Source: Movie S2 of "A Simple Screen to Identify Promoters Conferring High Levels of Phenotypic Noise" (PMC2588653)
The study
The authors put random genomic fragments of the bacterium Salmonella Typhimurium in front of a promoterless GFP gene on a low-copy plasmid. Replicate populations carrying this library went through seven rounds of cell sorting, either with alternating selection for bright and dim cells or, in control populations, with sorting irrespective of GFP level. Single clones were then isolated and their cell-to-cell variation in GFP was measured.

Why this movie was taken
It follows one clone isolated from a control population, in which the promoter of dcm (a DNA cytosine methylase gene) on the plasmid drives GFP. A microcolony is filmed as it grows. Single panel: phase contrast merged with GFP fluorescence (shown in green), so green reports GFP in each cell. The film covers 178 min in 76 frames (about 2.4 min per frame if evenly spaced). No clock or scale bar is visible in the first and last frames; the growth conditions under the microscope are not given.

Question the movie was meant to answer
As a microcolony grows, how does GFP level compare between cells, and does it change over time or along lineages?

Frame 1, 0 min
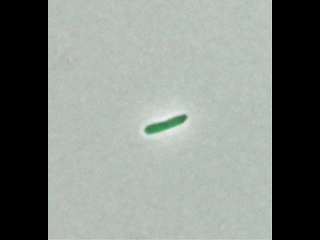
A single Salmonella founds this microcolony, and every later cell will inherit its cytoplasm, its GFP and copies of its reporter plasmid. RNA polymerase transcribes gfp from the plasmid's dcm promoter, ribosomes translate the message, and the protein folds and matures into its fluorescent form. GFP of this kind is usually stable, so in growing bacteria its concentration is set mainly by synthesis against dilution as the cell enlarges, and at division each daughter receives roughly half. Bursts of transcription, plasmid copy number, uneven partitioning and differences in growth rate could all make sisters diverge. Because this clone comes from a population sorted without regard to GFP level, it shows how much variation a promoter carries when fluctuation was not selected, and whether any difference persists along lineages.

The founder already contains clear GFP signal, so the promoter has been active before filming began. The protein fills the rod almost from pole to pole, as expected for a freely diffusing cytoplasmic protein, with no obvious inclusion. The cell is about five times longer than wide and slightly bent near its middle, so it is probably late in its cycle and approaching division, although no septum is resolved. One cell cannot yet reveal variation; it provides the starting level for its descendants.

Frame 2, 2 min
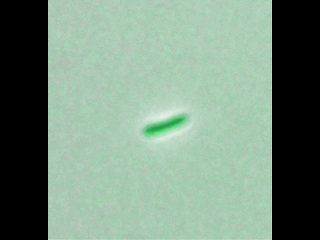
The founder remains one undivided rod, with no visible constriction and no clear gain in length. That is unsurprising: even if it were doubling every 25 to 30 minutes, it would lengthen by only about 6% in this interval, too little to separate from the softer focus. FtsZ could already be assembling a division ring at midcell, but nothing here shows it.

The stronger GFP signal should not be read as a burst from the dcm promoter, because the cell-free surroundings brightened too, pointing to a change in exposure or display scaling. A true jump this fast is also unlikely: new GFP must be transcribed, translated and then mature its chromophore, which typically takes several minutes or more, and it would add to a large existing pool. GFP still extends along the whole cell, consistent with a soluble protein awaiting partition between daughters. Comparisons between sisters within one frame will therefore be safer than absolute brightness across time.

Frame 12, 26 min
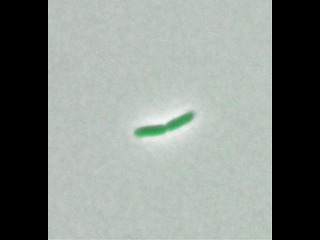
The founder is dividing into two sisters of nearly equal length. A barely visible midcell dip at 7 min becomes a clear waist by 12 min and a sharp constriction by 19 min, despite poor focus at several moments between. In Salmonella's relatives, the FtsZ ring directs septal wall synthesis at midcell while Tol-Pal draws the outer membrane inward and amidases split the shared wall. The sisters still touch end to end, so whether their cytoplasms are sealed from each other can't be resolved.

Growth continues through division: the cell lengthens by nearly a fifth between 7 and 19 min, and the pair is about a third longer by 26 min, implying a doubling time of roughly 45 to 50 min.

GFP fills both sisters at similar levels, as expected when a soluble protein splits with the cytoplasm; any plasmid imbalance would take time to show. The apparent dimming cannot be assigned to dilution, because the background fell too.

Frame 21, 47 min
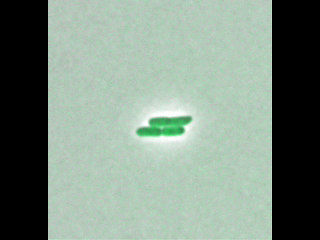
The sisters have separated and one is already dividing again, while the other shows only a faint midcell notch. Between 26 and 28 min they slipped from end to end to partly side by side, too fast for growth alone, so stored stress was released. The last septal wall link may have been cut then. Another explanation is known from *E. coli*, where rods stick to the substrate mainly by their old poles, so sisters elongate toward each other and the pair buckles (PMC5856753). Further growth then increased their overlap.

The sisters were almost equal in length at 28 min, but the lower one has since grown by about 40% and the upper by about 30%, so growth rate already differs slightly. The lower cell constricts only about 20 min after the first division, before doubling its length. In *E. coli*, cells born long divide after adding a roughly fixed length, which returns size toward average; the long founder's daughters may be doing the same.

GFP remains similar across the cells. Without synthesis this growth would dilute it by roughly a quarter, so the dcm promoter is probably still active, though the drifting background prevents proof.

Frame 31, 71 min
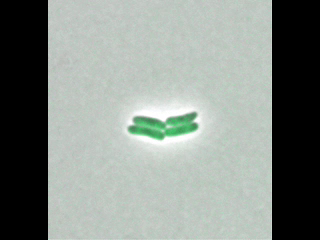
The second round of division is complete, leaving four cells. The upper cell, which had only a faint notch at 47 min, is cleanly constricted by 57 to 59 min, about 10 min after its sister, so the two lineages are already slightly out of step. Combined cell length rises by about half over this interval, implying a doubling time near 40 min. Both lineages lengthen similarly, so the earlier growth difference hasn't persisted. None of the four shows a clear new septum.

Unlike the first sisters, these stay nearly end to end, and both pairs fold at their new poles into matching shallow Vs. Elongation against friction with the substrate probably makes the chains buckle, while contact with the neighbouring pair limits sliding and keeps the folds aligned.

GFP persists in all four despite growth that would dilute it by a third, making continued dcm promoter activity more likely. From 59 min the upper pair carries roughly 10 to 20% less GFP signal than the lower pair. Phase darkness doesn't explain this, because the upper cells are slightly paler in phase; it may be a small lineage difference, uneven focus or uneven glow from neighbours.

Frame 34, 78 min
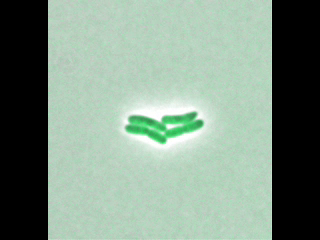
The lower lineage is entering a third round of division ahead of the upper one. Its left cell now has a clear midcell notch, probably an early constriction, and its right cell has a fainter one, while neither upper cell shows a convincing notch. The roughly 10 min head start from the last round therefore seems to persist. Summed cell length rises by about 15% in 7 min, broadly consistent with the earlier 40 min doubling.

The upper sisters are losing their end-to-end alignment. The right sister's outer pole hardly moves while its inner pole advances over its sister's, and a cell-free gap opens between the right-hand cells, mainly by 76 min. Elongation probably overcame the remaining pole-to-pole contact, so the matching folds I described are giving way to sliding.

All four cells brighten together at 78 min along with the cell-free background, so this isn't evidence of a promoter burst. GFP remains similar among them, and the upper pair's duller look is too slight to call a lineage difference.

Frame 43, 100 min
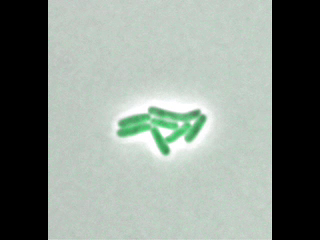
Three of the four cells complete their third division, while the right-hand upper cell shows no convincing septum. The lower left cell is clearly split by 81 min and its lower right sister by 83 min; the upper left cell is constricting at 83 to 85 min and separate by 88, so the lower lineage keeps a lead of only about 5 min. The late cell has grown by about half, like the others, to beyond the length at which they divided. Division therefore seems delayed without slower growth; its kink lies well off midcell, about two cell widths from the outer pole, so it is probably a bend.

The lower right daughters shift abruptly from end to end to partly side by side between 88 and 90 min, probably releasing growth stress as they come apart.

GFP persists in every cell. Inner cells look brighter than outer ones, including between the lower right sisters. Those two are about equally dark in phase, and their halves already differed at 78 min while sharing one cytoplasm, so light from neighbouring cells is a likelier cause than promoter noise.

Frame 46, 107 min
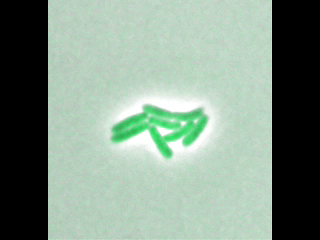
All seven cells keep elongating, each by roughly 15 to 20% in 7 min, without completing another division. That is slightly faster than a 40 min doubling would give, although softer focus at the end may exaggerate it. The undivided upper cell grows in proportion to the others, so its division is still delayed without slowed growth. At 107 min a faint notch appears near its middle, well away from the kink, and is probably a late septum, though one soft view can't separate constriction from a bend.

Growth is also reshaping the colony. The two left cells swing their outer poles steadily downward while lying side by side. The inner right cell, caught between its sister and the lower middle cell, curves by 107 min, probably because its elongating wall is pressed against these neighbours.

All cells and the background brighten together at 107 min, so no promoter burst is implied. The inner-outer GFP contrast also shrinks within minutes, too fast for synthesis or dilution, which favours an optical effect of focus and neighbours over promoter noise.

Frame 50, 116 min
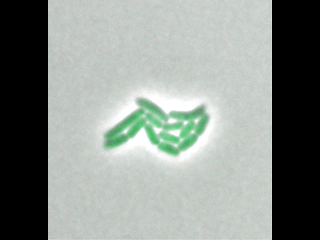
A wave of division takes the colony from seven cells to thirteen. Within the lower lineage, the inner right cell splits by 109 min, the outer right and lower middle cells constrict by 112, and the lower left cell by 112 to 114. In the upper lineage, the inner middle cell splits by 116 and its left sister remains undivided, so the lower lineage keeps its small lead.

The late upper cell is clearly two by 109 min, about 20 min after its sister divided. It splits near midcell, not at its off-centre kink, which stays about two cell widths from the outer pole, so the kink was a bend and the division was truly late. Each half is born almost as long as neighbours that are about to divide, so growth ran on normally while septation waited.

Between 112 and 114 min, the lower middle cell's outer daughter swings against the outer right pair, closing a ring. This is too fast for elongation alone; stress released at the new septum probably contributes.

GFP passes to all daughters at similar levels. The dimming by 109 min affects the background too, so it isn't dilution, and no lineage stands out.

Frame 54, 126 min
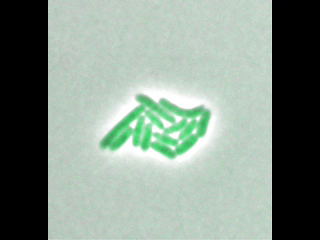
The colony grows without completing another resolved division, so thirteen cells remain and recent division sites give way. The long left cell lengthens by roughly a fifth in 10 min, close to the earlier 40 min doubling, yet shows no clear septum even though its sister had split by 116 min. Division timing therefore varies between these sisters while elongation continues, unless a septum is hidden.

The upper pair, probably the halves of the late cell, slips between 116 and 119 min: the right cell's inner pole rides over its neighbour, and further elongation increases their overlap. Between 119 and 121 min, the lower left inner daughter abruptly swings away from its sister, then settles beside the middle cell by 123 min. Such speed again suggests stored stress released as a last wall link breaks, with sliding and side contact making the colony more compact.

GFP remains similar between sisters. The brightening from 121 min includes the background, so it isn't evidence of induction.

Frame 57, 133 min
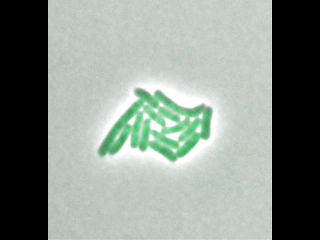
The upper lineage adds one division, taking the colony from thirteen cells to fourteen. The left cell of the slipped upper pair narrows near its middle by 128 min, is cleanly split by 131, and its daughters remain nearly end to end at 133. Its sister, the long curved cell beside it, shows no clear septum, nor does the even longer left cell. Both keep elongating, by roughly 15 to 20% in 7 min, so later division again reflects variation in septation timing rather than arrested growth. Other cells lengthen too, and the spreading colony pushes its outer members apart.

The new sisters provide a useful test of GFP variation. The outer one looks darker than the inner one, but their shared cytoplasm already had a darker outer end at 126 min, although soluble GFP would mix along a cell within seconds. Position therefore probably explains much of the inner-outer difference, through phase halos and fluorescence spilling from neighbours. Colony-wide brightness alternates with the background, so dcm promoter activity has not visibly changed.

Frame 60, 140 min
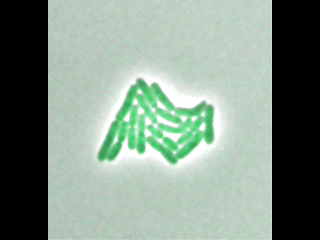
A new wave of division sweeps the colony, taking it from fourteen cells to at least eighteen. The lower middle inner cell visibly separates by 138 min and the lower left cell by 140. Both late upper-lineage cells also complete septation: the long curved cell at its bend by 138, the long left cell by 140. Each yields nearly equal halves, so midcell placement worked and only timing was late. One vertical cell and the inner right cell are probably dividing too.

Division size varies widely: the long left cell's halves are each about as long as the whole lower middle cell just before it split. Many lower-lineage cells divide only about 25 min after birth, faster than mass doubles, so their daughters are becoming shorter.

The outer upper cell swings steadily upright, probably pushed by the elongating left cell beneath it.

GFP is similar between new sisters. The brightening at 138 min includes the background, so it is no evidence of dcm promoter induction.

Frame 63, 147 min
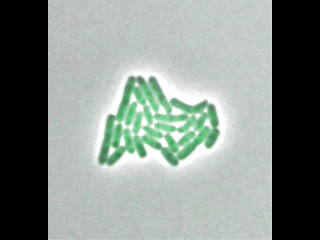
The division wave continues, taking the colony from about 20 cells to about 25. The lower middle outer cell is split by 142 to 145 min. The vertical and inner right cells I suspected of dividing are split by 145, as is the inner cell beneath the upper pair, and the right edge cell follows by 145 to 147. The curved upper right cell, born less than 10 min ago, bends near its middle without a septum, and its free pole rises by about a cell width between 145 and 147 min. The two long left cells keep elongating without a clear septum.

Fresh division sites act as hinges. The left cells slip from end to end to partly side by side between 142 and 145 min, shortly after their septum appeared, and the right edge daughters fold sharply by 147. As before, elongation pressure is probably released when sisters come apart, letting the colony spread in two dimensions.

New sisters keep similar GFP. The dimming by 147 min includes the background, so it doesn't show dilution or falling dcm promoter activity.

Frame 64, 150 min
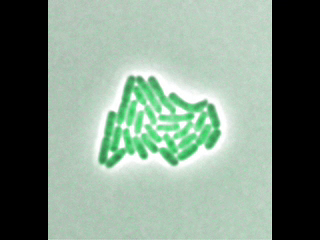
Three long cells complete division almost together, taking the colony from about 25 cells to about 28. The left edge cell, one of the two long cells without a septum at 147 min, is now split near its middle only about 10 min after its own birth. It was born from the long left cell that waited some 50 min to divide, so this quick second split looks like catch-up. In *E. coli* filaments starved of FtsZ, waiting division sites all fire once FtsZ returns (PMC5061873); something similar may happen here on a small scale. The rightmost of the upright upper cells and the long cell at the lower right also become pairs. The other long left cell shows only a faint notch.

The newly divided upper cell kinks at its septum as its inner daughter tilts outward, while the adjacent pole of the curved upper right cell keeps lifting. The daughter probably pushes its neighbour aside as the stiff rod becomes a hinge, relieving growth pressure.

GFP is shared without an obvious imbalance. The upper pair's darker outer half was already darker before division, favouring an optical edge effect over unequal inheritance, and the brightening includes the background.

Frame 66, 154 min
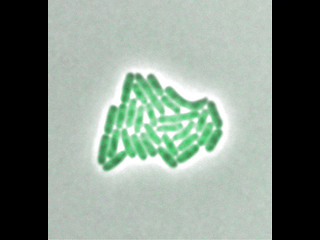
The second long left cell completes the division hinted at by its faint notch, taking the colony from about 28 cells to about 29. Its constriction deepens by 152 min, and by 154 two nearly equal sisters have a distinct gap between their poles, only about 14 min after the cell was born. The long left cell, undivided for some 50 min, has thus become four cells in about a quarter of an hour, so its late lineage has caught up. The left edge and upper right pairs also separate more clearly at their fresh division sites, probably as remaining wall links are cut. The curved upper right cell, the long upright cell beside the upper pair and the long horizontal inner cell keep elongating without a clear septum; the last two lengthen by roughly 10%, so septation timing still varies without arrested growth.

That elongation spreads the colony: the left edge pair extends upward, and the curved cell's free pole keeps lifting away from the newly divided pair beneath it.

The new left sisters shared one cytoplasm minutes ago, yet the exposed upper one looks darker than its flanked sister, again favouring an optical edge effect over unequal GFP. The colony-wide dimming includes the background, so no change in dcm promoter activity is shown.

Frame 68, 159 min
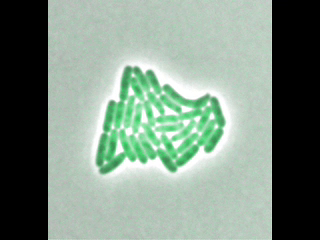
Two of the three laggards complete division, taking the colony from about 29 cells to about 31. The long upright cell beside the upper pair is already separated near its middle by 157 min, and the long horizontal inner cell follows by 159, each giving nearly equal halves. Only the curved upper right cell still lacks a resolved septum, though its thickened bend could hide one. Five complete rounds from one founder would give 32 cells, so it may be the last to finish this round, and every lineage appears to have kept dividing.

The other cells elongate by roughly 10%, consistent with a doubling near 40 min, and this pushes the colony's outer members apart.

The horizontal sisters offer a fairer GFP comparison because both are flanked by neighbours, and they look alike, as expected when soluble GFP splits with the cytoplasm. The upright pair's darker outer end predates its septum, so it doesn't indicate unequal inheritance or promoter noise.

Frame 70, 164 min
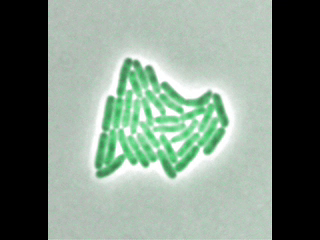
The colony is between division waves: its cells elongate, but none completes a new resolved division, so about 31 remain. Several edge cells lengthen by roughly 10 to 15% in 5 min, slightly more than the 8 to 9% expected for a 40 min doubling, though such short rods are hard to measure precisely.

Growth is stretching the colony unevenly. It gains about 10% in height but only a few percent in width, because the stacked upright cells on the left extend along their long axes and push the top and bottom edges apart. Rods add wall along their sides, so shared alignment gives the colony a preferred direction of spread.

The curved upper right cell is now nearly twice its neighbours' length, and a faint narrowing near its middle at 164 min may be a septum starting. The thickening at its off-centre bend lies about two cell widths from the outer pole, where a bend has sat since before this cell was born, so it is probably not a division site.

GFP stays similar among comparably surrounded inner cells. The slight dimming at 164 min includes the background, so dcm promoter activity has not visibly changed.

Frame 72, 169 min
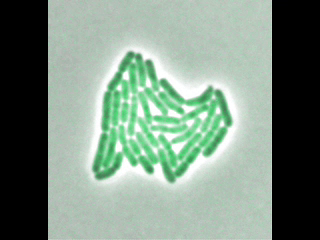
A new division wave begins, taking the colony from about 31 cells to roughly 36. The upper left edge cell constricts at 166 min and is two by 169. An inner upright cell and a lower middle cell are also splitting by 166, and the outer lower right cell follows by 169, while its inner neighbour has a clear notch. The curved upper right cell finally divides near its middle, with a gap between the poles by 166 to 169 min, about 30 min after its birth. The off-centre thickening stays inside its right half, as expected of an old bend.

The upper left pair folds as its lower daughter's free pole swings outward onto the left stack. The inner column extending upward probably pushes it, with the fresh septum acting as a hinge. The bottom left cell also bends sharply, without a resolved septum.

The inner upright sisters and the equally exposed upper left sisters each match in GFP. These fair comparisons support near-equal partitioning, with no visible sister-to-sister promoter noise.

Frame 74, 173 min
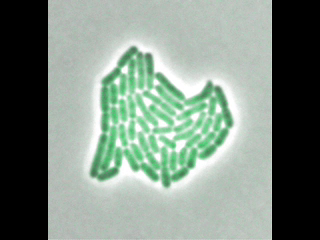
The division wave peaks, taking the colony from about 36 cells to about 50. By 171 min the bottom left cell is split at its bend, confirming the septum I couldn't resolve, and a second-column cell and the outer right cell are also pairs. Many inner cells follow by 173. This wave comes roughly 25 min after the last, faster than mass doubles, so newborn rods keep getting shorter. The two long lower left cells still show no clear septum.

Fresh septa loosen the packing. One undivided inner rod swings from horizontal to diagonal by 171 min, and lower right cells turn upright by 173. Such speed suggests growth stress stored in the packed colony and released as neighbouring sisters come apart.

GFP matches between similarly placed sisters. The bottom middle pair's darker outer daughter was already the darker end before septation, again favouring an optical edge effect over unequal inheritance. The dimming includes the background, so dcm promoter activity hasn't visibly changed.

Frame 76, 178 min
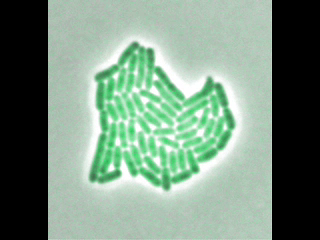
Division slows as the wave ends, but earlier septa now work as hinges. The inner diagonal rod is two by 176 min, and its lower daughter has turned to lie beside the neighbouring rods. The inner of the two long lower left cells splits by 178; its outer neighbour remains unresolved. The middle row of the left stack tilts together, and two lower right cells reverse their lean by 176, probably as growth pressure is released. I count just under 60 cells, up from about 50 at 173 min; six complete rounds would give 64.

Total cell length has risen roughly 30-fold, so the founder's GFP alone would be diluted to about 3%. Yet GFP signal above background in the cells shows no sustained fall over the film, only swings that follow the background. That strongly implies sustained dcm promoter activity. Similarly placed cells match, and darker cells follow the colony edge across lineages. This clone shows no clear heritable GFP difference; subtle noise can't be excluded.

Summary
One Salmonella built a colony of just under 60 cells in 178 min through repeated rod elongation, midcell division and sharing of GFP between daughters. The founder constricted by 19 min and its daughters slipped side by side by 28. Division waves then brought the colony to four cells by 71 min, thirteen by 116, about 31 by 159 and nearly 60 by 178. Total cell length rose roughly 30-fold, so mass doubled about every 35 to 40 min. Division was less regular than elongation: two upper-lineage cells divided late but kept growing. Growth also shaped the colony, as chains buckled, fresh septa acted as hinges and aligned rods pushed the edges apart. Soluble GFP from the plasmid's dcm promoter passed to both daughters at each division. Growth would dilute the founder's own GFP to about 3%, yet the signal above background in the cells shows no sustained fall, so synthesis must have continued.

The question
The movie answers largely. Similarly placed cells carry similar GFP, and sisters match, notably the horizontal pair at 159 min and the inner upright and upper left pairs at 169. No dim or bright lineage lasts; the upper pair was 10 to 20% duller around 59 to 71 min, but by 90 min its left cell's own daughters differed by as much. Along the cells' midlines the spread of GFP signal stays about 20 to 25% of the mean throughout. In the study's fliC movie, prepared with the same kind of merge, that spread grows from about 30% to over 80% as whole chains of related cells turn bright while others fade. Such lineage differences would therefore have shown here. Darker cells do line the colony edge across lineages, by about 20% even after the phase signal is subtracted. Neighbours' stray fluorescence probably explains this, because halves of one undivided cell already differed and contrasts changed within minutes, although lower GFP in edge cells isn't excluded. Over time the level looks steady, apart from swings shared with the background, as at 78 and 133 min. Modest noise needs fluorescence alone.

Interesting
Cells became shorter: the roughly six rounds of division outpaced about five doublings of mass. A long founder returning toward normal size, or changing growth conditions, could explain this. I am fairly sure of the trend, less of the cause. Measuring birth and division lengths in many microcolonies under constant medium flow would test it.

Late cells caught up. The long left cell, born near 88 min, divided only at 140, but its daughters then split 10 and 14 min later, giving four cells by 154. Elongation never stopped, so chromosome copying probably continued too and division sites were waiting. In *E. coli* filaments starved of FtsZ, waiting sites all divide once FtsZ returns (PMC5061873). I am confident of the timing, less of the mechanism; tracking FtsZ and chromosomes across many lineages would test it.

Fresh division sites often gave way abruptly, as by 28 min and at 88 to 90 and 142 to 145. Cutting the last wall link could release growth stress; in *E. coli*, adhesion at old poles also makes elongating sisters buckle and reposition rapidly (PMC5856753). I am confident of the movement, not of which cause dominates. Amidase mutants, adhesin mutants and second-scale imaging would separate them.

